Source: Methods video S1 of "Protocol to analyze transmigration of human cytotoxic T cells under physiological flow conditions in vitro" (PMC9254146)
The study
A methods paper describing how to film and score human CD8+ cytotoxic T cells (CTL) from blood as they meet a layer of human umbilical vein endothelial cells (HUVEC) under flow in a plastic microchannel.

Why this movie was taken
It is the TNFα control example. The HUVEC monolayer was treated with TNFα for 20 h, then 1 × 10^6 CTL, rested overnight after isolation, were injected into the flow. Single panel, phase contrast, no fluorescent labels. The large cells covering the field are HUVEC; white spots in the stream are passing CTL. In this assay a CTL on top of the monolayer is usually bright, and one underneath is evenly dark; a flattened CTL on top can also darken, unevenly and temporarily. The protocol uses about 0.7 dyne/cm2 shear, a 10× or 20× objective, and 15–30 min at 5–10 s per frame; the exact values for this movie are not stated, and no clock or scale bar is visible.

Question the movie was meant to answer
How do CTL behave when flowed over a TNFα-treated endothelial monolayer, and how do their position, shape and contrast compare over time?

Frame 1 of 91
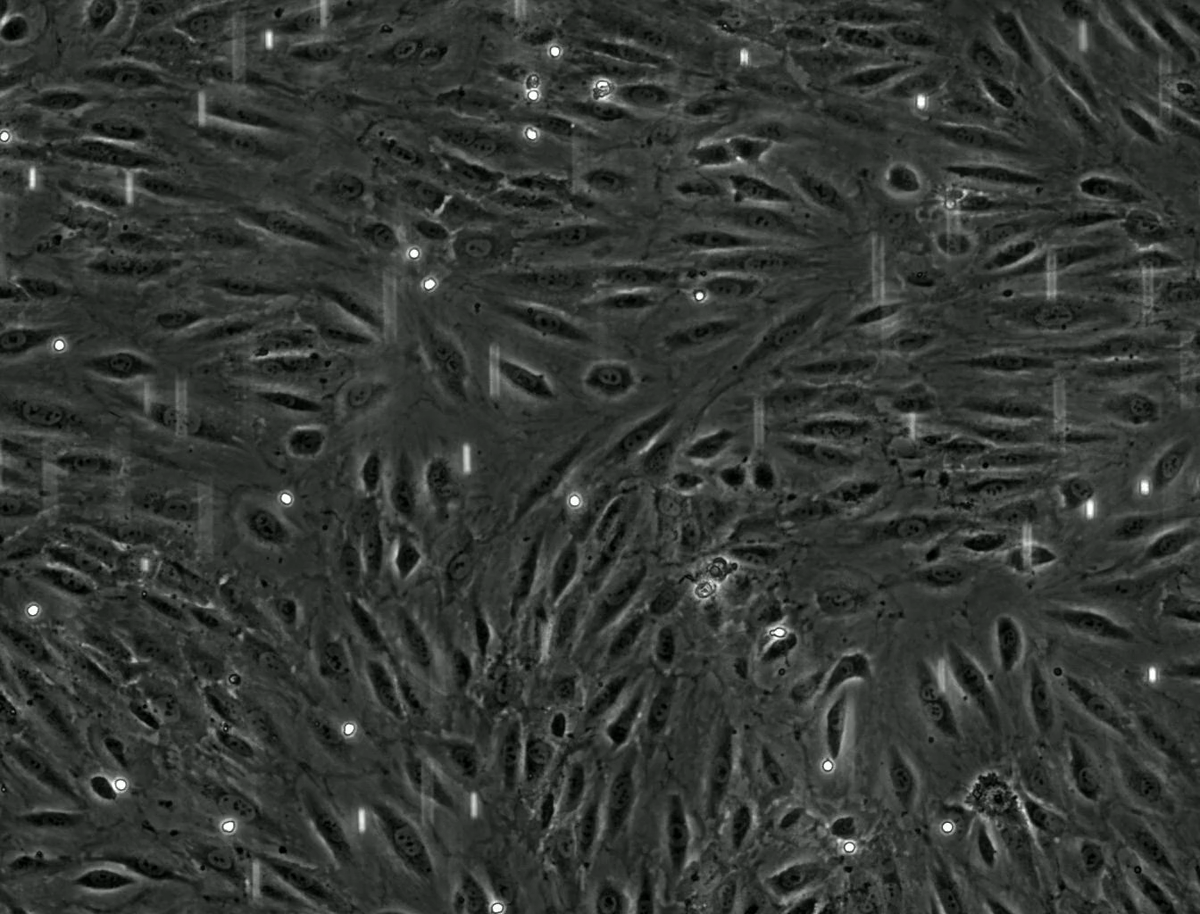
The endothelial monolayer is already capturing T cells from the stream, but their crossing has yet to be shown. HUVEC cover the channel floor as a nearly continuous sheet of spindle-shaped cells with visible nuclei, lying in swirling domains, many of them across the flow. Elongation fits 20 h of TNFα, and the mixed orientation suggests that shear has not organised the layer.

From other work, TNFα acts through NF-κB to make endothelium display E-selectin, VCAM-1, ICAM-1 and chemokines. Selectins and VCAM-1 slow passing lymphocytes; chemokine signals then activate LFA-1 and VLA-4, which hold the cell against shear, and LFA-1 binding ICAM-1 supports crawling to an exit site. The movie asks how far CTL get along this sequence.

Now, CTL smeared into long, faint streaks are probably moving fast above the layer, while short, bright streaks suggest slower cells near the endothelial surface. About twenty compact, unsmeared bright cells appear captured, although one frame cannot separate firm arrest from very slow rolling. Most are still round, so they have probably just landed; one beside a dark endothelial cell is drawn out, perhaps starting to polarise. Small dark bodies cannot yet be called transmigrated CTL, since debris or shrunken HUVEC could look alike.

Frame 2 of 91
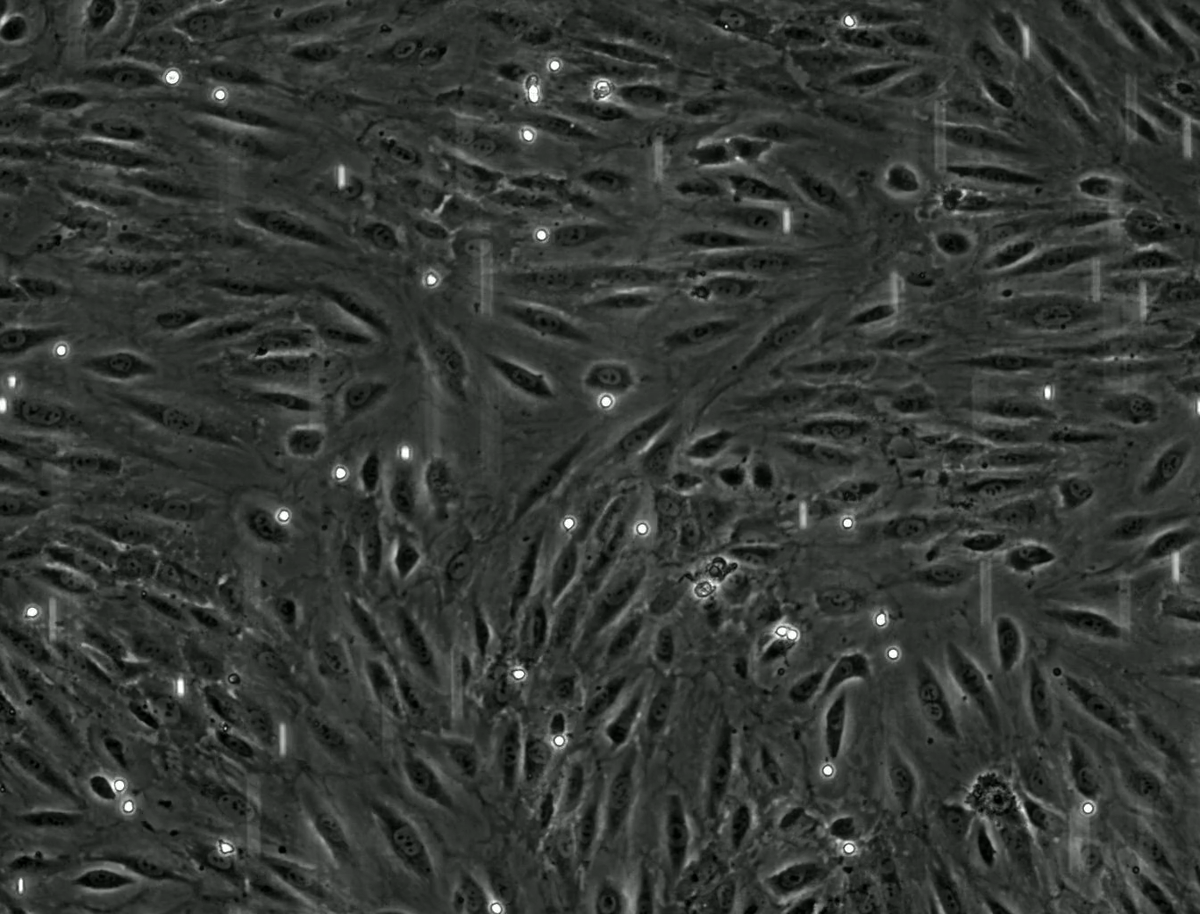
The TNFα-treated endothelium keeps capturing CTL, and capture now separates into firm arrest and slow movement under drag. About a dozen compact bright cells sit where none was before, while several seen earlier are gone from their spots, having detached or moved on too far to match. Of those that can be followed, many barely moved, which fits integrin-held arrest. A few shifted one or two cell diameters, all along the axis of the passing streaks, suggesting slow rolling or bonds that break and re-form. Some of the cells I called captured were therefore only braked.

A second CTL now lies against the drawn-out one beside the dark endothelial cell, so that site may be especially adhesive, or the two may simply have met by chance. Most CTL remain round and bright on top of the HUVEC. One small bright sphere in the upper part of the layer, probably a CTL, has already lost its brightness in place and become a low, dark-edged body. That is the first shape change after arrest, quick enough for chemokine-triggered spreading. Its grey centre and bright fringe do not show that it is beneath the sheet, and the HUVEC look unchanged.

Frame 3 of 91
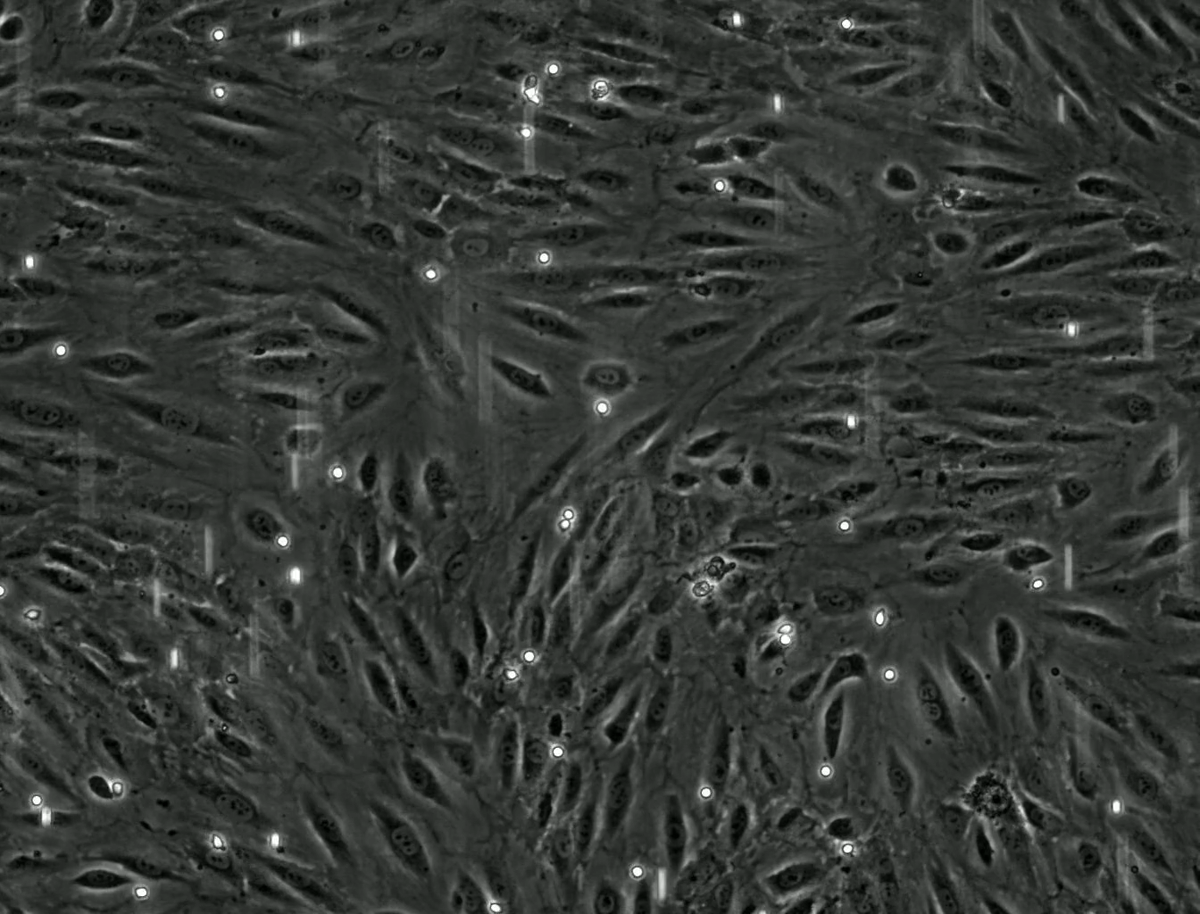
More arrested CTL are now changing from round to spread, so capture is leading on to shape change at several sites. Near the edge of the field, a CTL that was a bright sphere has stayed in place but become smaller-looking, pointed and less bright. Another, pressed against a shrunken dark endothelial cell, now has a grey centre inside a bright rim, while its close neighbour has left that spot. Less brightness fits flattening, because a thinner cell refracts less light. Probably chemokine signalling and integrin engagement are driving actin-based spreading. Both keep bright edges and neither is evenly dark, so neither has clearly crossed. The CTL that flattened earlier in the upper part of the layer remains a low, dark-ringed body.

Other CTL still grip weakly: several appear to have slid one or two diameters in a common direction, presumably downstream, while HUVEC beside them stayed put. New round cells have also landed, one touching a CTL already held, perhaps caught by it or by the same adhesive patch. Arrest and spreading are therefore unsynchronised across the layer.

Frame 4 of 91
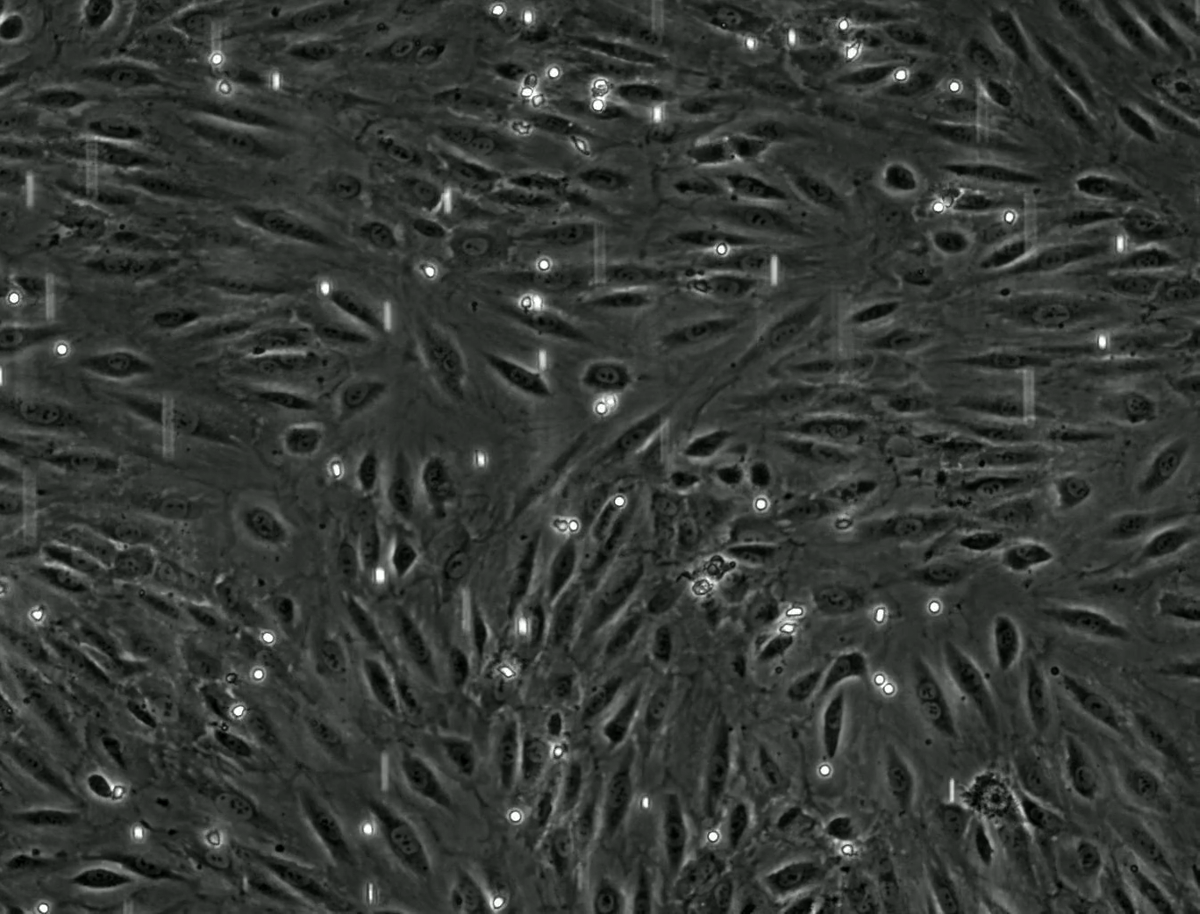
CTL capture continues, and more of the arrested cells are passing from round to spread. On the right side of the layer, a CTL that was a bright sphere has stayed in place but become small, grey and irregular; in the upper part, two other flattened or drawn-out CTL now lie near an existing cluster. Shape change within one frame interval is fast enough for chemokine-triggered actin remodelling, probably with LFA-1 and VLA-4 anchoring the cell. Bright edges remain, so I read these cells as flattened on top of the HUVEC.

Newly stopped or slowing CTL are often found touching held ones, forming several pairs. Adhesive patches of endothelium or T cell–T cell contact could explain this, but chance is not excluded at this density. One older pair has changed from lying along the flow to across it, with one member now dimmer, by crawling or by replacement.

Firm hold is still not universal: the CTL beside a large isolated HUVEC nucleus has gone, and that HUVEC looks unchanged.

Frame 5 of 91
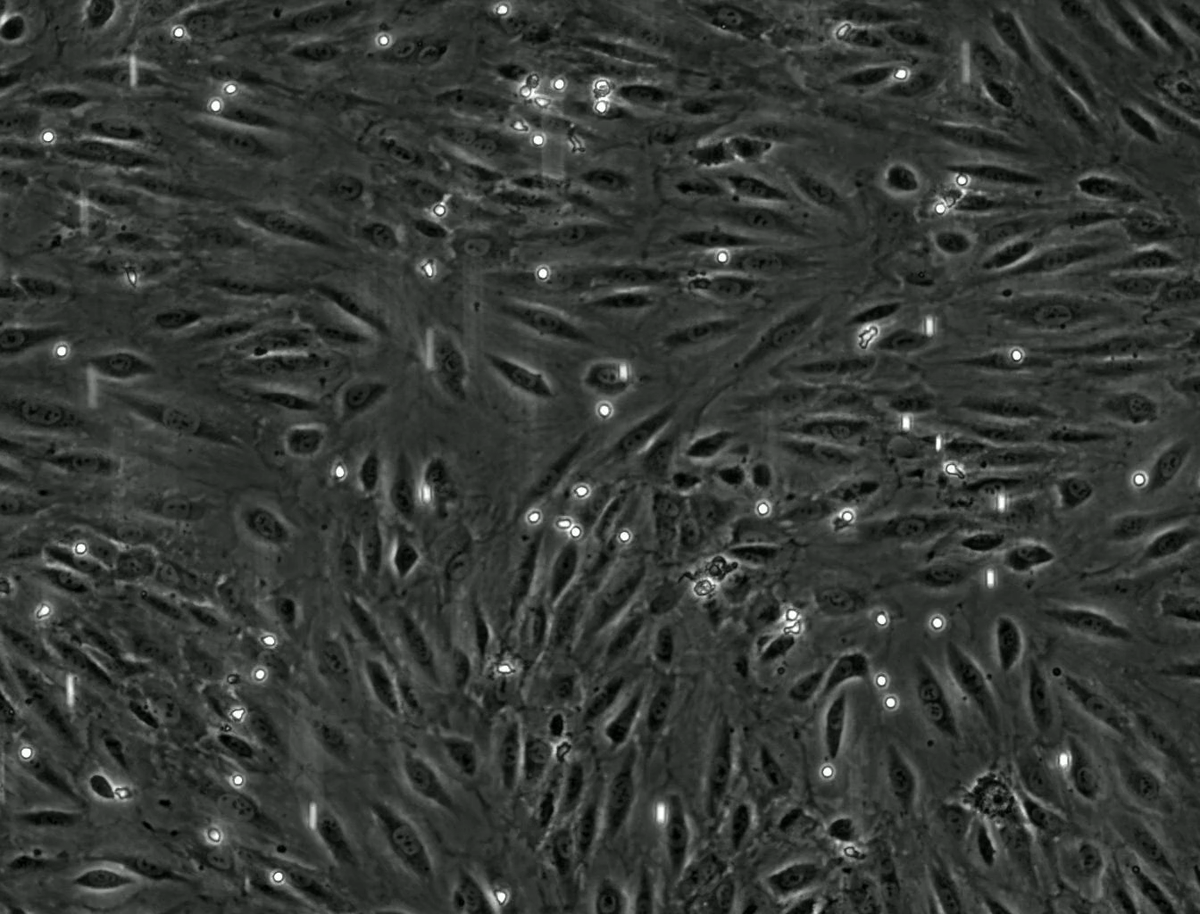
More CTL are moving from arrest into spreading and polarising, but none is yet convincingly beneath the HUVEC. In the upper part of the layer, a drawn-out CTL has stayed near its site while losing most of its bright body, leaving a thin, crooked, dark-edged outline; farther along the same part, a round CTL has become oval while keeping a bright centre. Patchy contrast and a sharp border fit thinning on top of the endothelium better than crossing. The first CTL to flatten is still a low, grey-centred body beside its HUVEC, so spreading can last for several frames.

Two irregular CTL now occupy previously empty sites, and another combines a bright body with a tapered process. They either changed shape within one interval or arrived already activated, perhaps after losing an earlier hold.

Arrest strength still varies. In one touching pair, the upstream CTL held while its partner slid about one diameter downstream and separated, so contact alone did not hold it. Several round CTL have disappeared from their sites, while others have landed near spread cells. The HUVEC remain essentially unchanged.

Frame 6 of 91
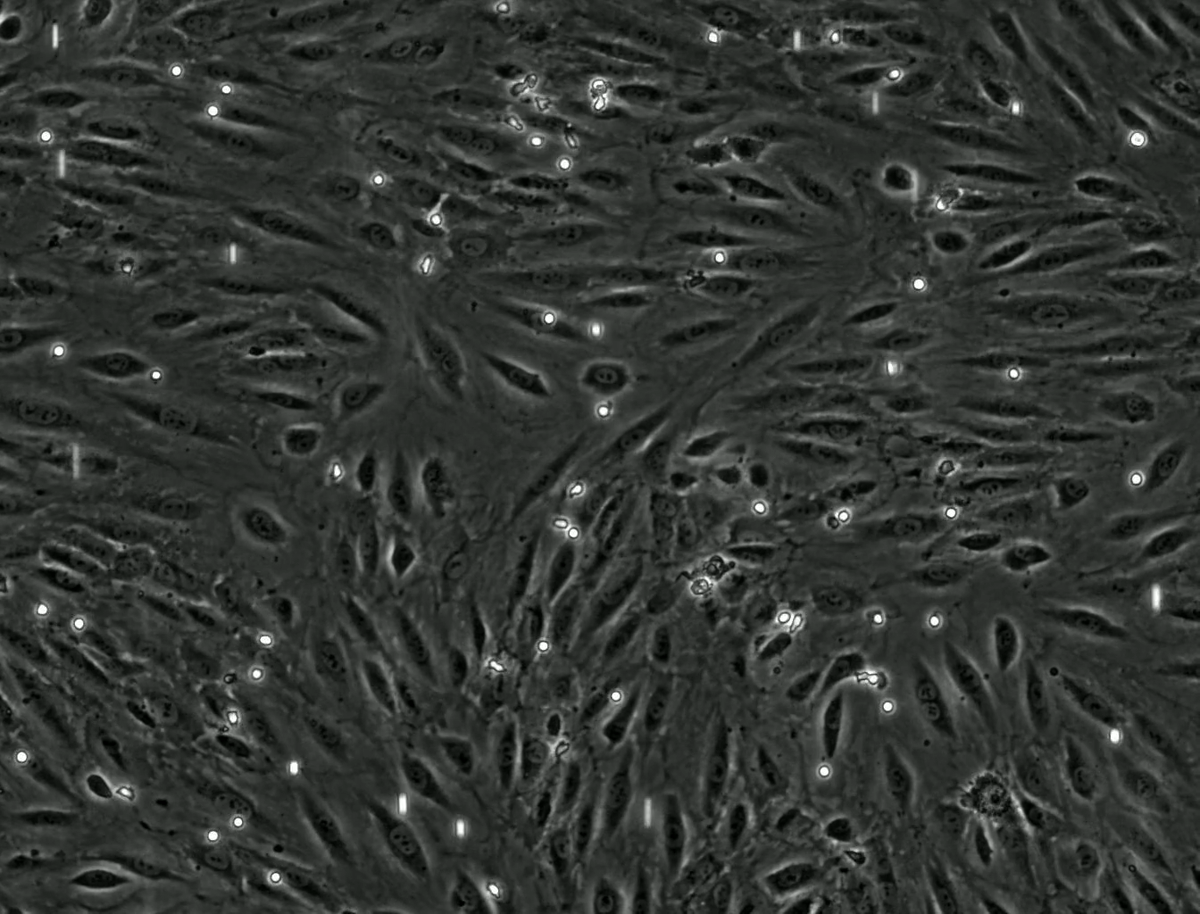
Several arrested CTL go further from round to spread here, but spreading does not yet guarantee a lasting hold. In a touching pair beside a curved HUVEC, the upstream CTL has changed from a sphere to a drawn-out cell with thin extensions lying across the flow, while its neighbour stays round. To the right, the CTL with a bright body and tapered process is now compact and grey inside a bright rim, its process gone. Both changes fit rapid actin remodelling, probably driven by chemokine and integrin signals, rather than stretching by drag alone.

By contrast, an outlined, irregular CTL between two HUVEC has vanished with no dark cell left in its place, so it most likely detached, though quick crawling is possible. Another touching pair has turned from along the flow to across it without leaving its site.

A small dark body beside one round CTL looks rounder than before, but it could be debris or a thinned cell. No CTL is clearly beneath the HUVEC.

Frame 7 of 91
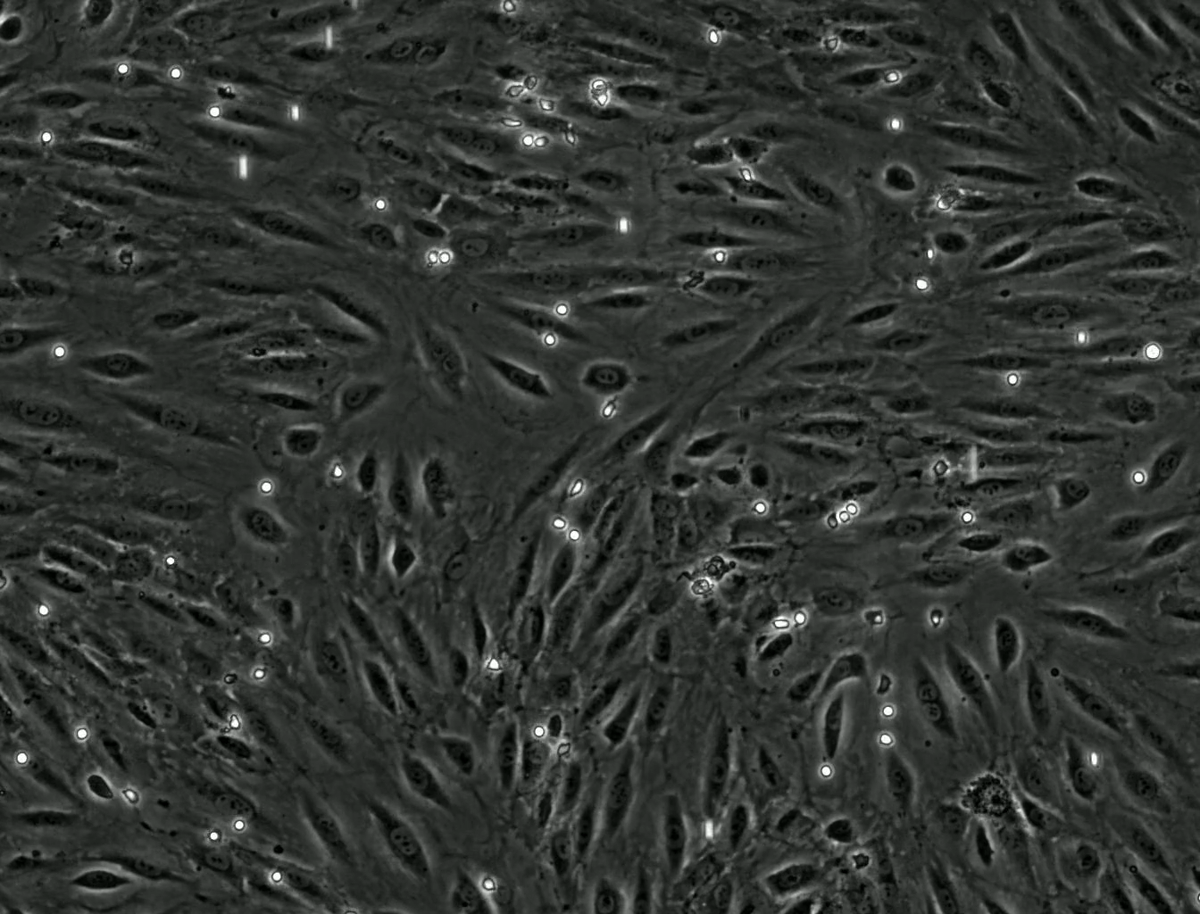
Spreading now reaches several isolated CTL at once. Two neighbouring CTL in the open area above the fan of HUVEC were bright spheres and have stayed in place while becoming partly dark, each keeping only a small bright spot. A third, below an isolated rounded HUVEC, has become drawn out. Staying put while losing height fits integrin-anchored, actin-driven flattening, probably triggered by endothelial chemokine. The darkening is uneven, so I still place these cells on top of the sheet.

Beside the curved HUVEC, the drawn-out CTL's bright extensions are gone, and a small, dark, crescent-shaped body remains. It may have retracted and thinned, or begun to cross, or a bright partner may have left. Its lasting contrast will decide.

The small dark body I thought could be debris is now oval with a bright rim, making a thinned CTL more likely. A new round cell has joined it and its partner, forming a row of three. Capture therefore continues on HUVEC that look unchanged.

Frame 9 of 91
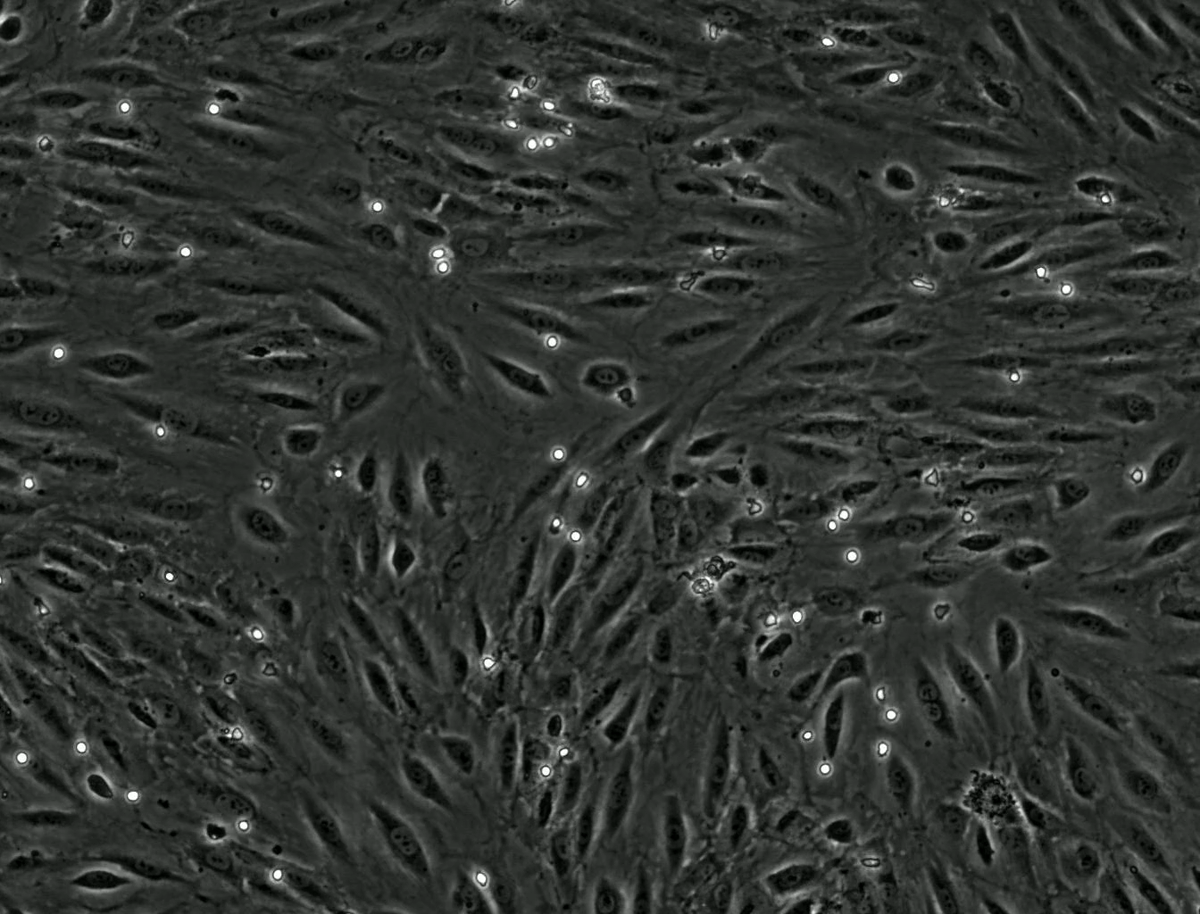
Spreading is now common among the arrested CTL, and some of their darkening proves reversible, so it does not by itself show crossing. CTL at many separate sites, including the one above the isolated HUVEC at left-centre, lost their bright spherical form in place and became flat, irregular outlines. This fits integrin-held cells extending lamellipodia, probably in response to endothelial chemokine.

The dark crescent beside the curved HUVEC first became a grey outline and then a bright oval. One of the two partly dark CTL above the fan of HUVEC also darkened almost completely, then became pale and outlined. Both probably flattened temporarily on top, which weakens my suggestion that the crescent had begun to cross.

Three CTL are better candidates for crossing: the other of that pair, the drawn-out cell that has moved against the rounded HUVEC's edge, and one near the lower left that darkened in place. All remain dark across two frames but keep some bright edge, so none is conclusive.

